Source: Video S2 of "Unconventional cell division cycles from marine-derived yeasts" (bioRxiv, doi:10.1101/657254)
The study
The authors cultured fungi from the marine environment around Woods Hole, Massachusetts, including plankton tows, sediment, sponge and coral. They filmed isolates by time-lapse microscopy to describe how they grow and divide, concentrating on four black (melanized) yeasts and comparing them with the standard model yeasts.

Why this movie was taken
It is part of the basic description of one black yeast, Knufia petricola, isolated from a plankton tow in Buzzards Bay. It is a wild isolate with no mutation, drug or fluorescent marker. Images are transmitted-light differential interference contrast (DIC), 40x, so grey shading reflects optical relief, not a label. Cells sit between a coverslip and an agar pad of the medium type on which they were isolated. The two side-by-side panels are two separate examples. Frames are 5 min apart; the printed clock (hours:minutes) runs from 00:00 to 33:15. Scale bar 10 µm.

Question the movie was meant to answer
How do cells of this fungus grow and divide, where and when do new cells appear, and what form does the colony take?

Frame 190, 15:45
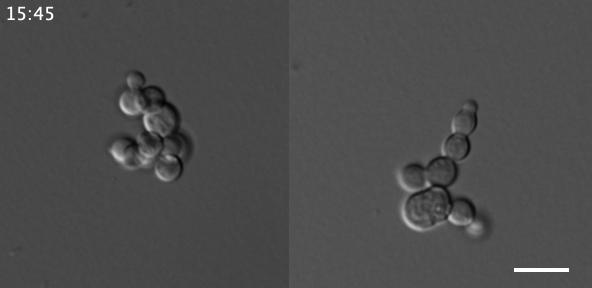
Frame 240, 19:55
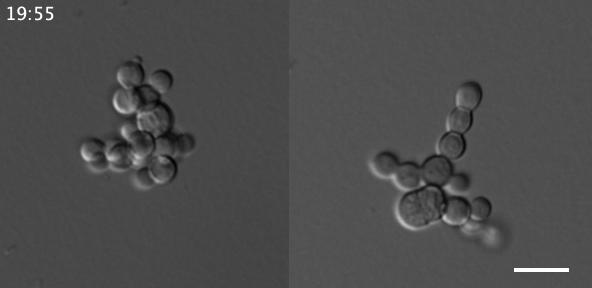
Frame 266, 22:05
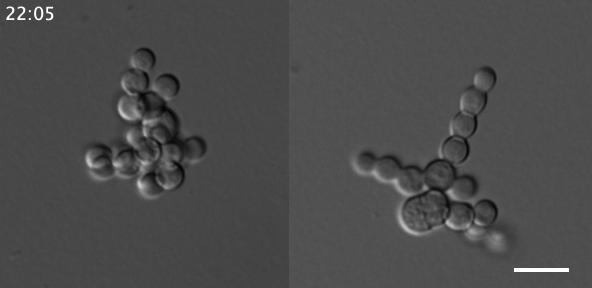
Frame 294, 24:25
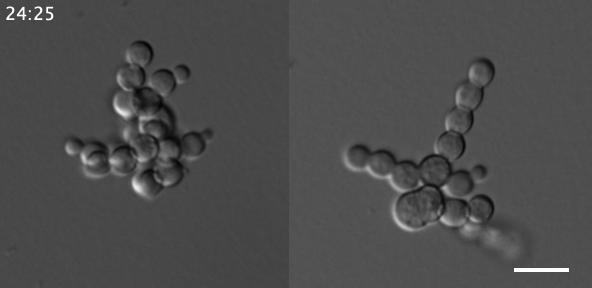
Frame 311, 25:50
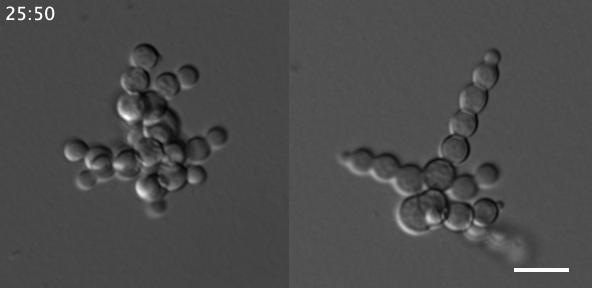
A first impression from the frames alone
Young end cells become lemon-shaped before budding, whereas the old round founder does not. Seen: the chain tip is clearly drawn to a point at about 15:05-15:10, and end cells taper again at about 20:05, 22:50, 24:40, 29:45 and 31:30-31:50 before small round buds appear. At 00:55 and about 06:15 the founder carries a bud on an otherwise round outline. Inference: recently made walls may still yield over a broad cap, whereas a mature melanized wall yields only at a small patch. This would make taper a readout of wall age. Alternatively, distal first buds may use a different polarity programme from later buds.

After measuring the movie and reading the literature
Chain-tip yeast cells turn pointed before budding
In one chain of a black yeast, all six successive end cells are briefly drawn to a point just before budding, but at least one equally young cell elsewhere pushes out an abrupt peg and one founder also forms a pointed corner, so this movie does not show that the shape reports cell age.

Not tested first: nothing in this movie labels wall age, melanin or polarity, only one K. petricola movie exists, and most older buds are out of focus or face a poor DIC direction. The cause of the pointed shape is therefore open.

What is seen is clear. K. petricola grows as strings of round cells that bud at their free ends. In one chain, six of six successive tip cells are drawn to a point before a neck forms. The point lasts about 10-25 minutes and gives way to a round bud. Several cells are in focus with an unbroken rim, so a tilted bud over the parent does not explain the best cases. No duplicated frames were found and drift is small. By eye, 11 of 17 young or end cells look pointed.

The first reader's rule, young tapers and old does not, is not supported. Of 15 young or end cells with width traces, 10 exceed 1.2 um and 5 do not. Cell H, about 315 minutes old and on its first bud, makes an abrupt peg. The right founder, of unknown age, forms a corner and a 1.58 um bump, within the 1.3-1.8 um chain range. C1's second bud, at about 490 minutes, measures 1.33 um. Both are defocused.

Several results cut the other way. The left founder's first bud is a narrow bump on a round cell, as the reader said. H and E are nearer the chain at their first usable frames (1.07 and 1.11 um), and an earlier difference-map method did not show H as narrow. The group test (p=0.035) was chosen after looking and omitted two side-branch cells.

My preferred reading is a small growth zone that looks like a lemon on a small cell and a nipple on a large one. Median width is 0.30-0.40 of diameter in five chain cells and 0.19 in one founder. It rests on one founder bud and does not predict narrow H and E, so I give it only about 0.45. DIC direction may create much of the contrast, as the chain lies near the shear axis. One H. werneckii cell also tapers, but its pole wall may be recent, so it does not settle age.

Figure 4 and the passages read describe spherical, isotropic cells and no pointed stage, and my searches found none in Knufia. What remains is a small descriptive addition from one chain.

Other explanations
(1) Wall age. For: 11 of 17 young or end cells look pointed; the left founder's first bud does not; C1's third bud is a small defocused peg by eye. Against: 5 of 15 young or end cells are below 1.2 um, H is an abrupt peg at about 315 min, and both older events with usable traces (right founder first bud, C1 second bud) are as wide as the chain, though defocused. Founder age is unknown. The H. werneckii cell is weak evidence: the preprint says these cells also grow at their poles, so the wall there may be recent. Decisive tests (old/new wall label, melanin-free strain) cannot be run here. About 0.2.
(2) A different polarity programme for first, distal buds. For: all six chain cells make first, roughly distal buds. Against: H is on its first bud without the taper; C1's second bud is 1.33 um wide. No marker. About 0.1.
(3) Optics. The chain lies near the DIC shear axis (about 43 degrees), where outlines are sharp; many other buds face weak or bright sides or are defocused. This could explain much of the contrast between chain and founder. Against it as sole cause: C2 and C3 deform in focus, and H on the dark-rim side still gives a peg. About 0.25 as main cause of the contrast.

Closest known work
Nearest, opened in passages: the source preprint 10.1101/657254. Same movie and the same directional budding; it describes spherical cells, not a pre-bud point. What is left as new is only the brief pointed stage in 6 of 6 cells of one chain. Its Video S1 (opened) shows a similar taper in one H. werneckii cell.
PMC10512386 (opened, passages): K. petricola genetic tools; no bud-emergence shape in passages read.
PMC7745021 (opened by keyword, no match): K. petricola toolkit; not otherwise read.
Abstracts only: PMC3240611 (growth zones with set width emerge from round fission-yeast spheroplasts; different organism, wall-less start); PMC5043577 (local wall elasticity in the S. cerevisiae mating projection; different process); PMC8334367 (title and opening: an apiculate Hanseniaspora; a standing rather than brief shape, by general knowledge).

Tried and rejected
Inverse-DIC reconstruction with thresholded contours: halos broke the chain outlines. Added-mass maps after wider registration gave chain caps of about 2 um but picked up whole-cell growth and shift; there the right founder buds were 1.6-1.7 um and H 1.9-2.0 um at a similar stage, so that method did NOT show H as narrow. Replaced by cell-registered edges. Edge traces for S1, left tip cell, left founder and C1 third bud rejected after viewing overlays. C5 diameter rejected.

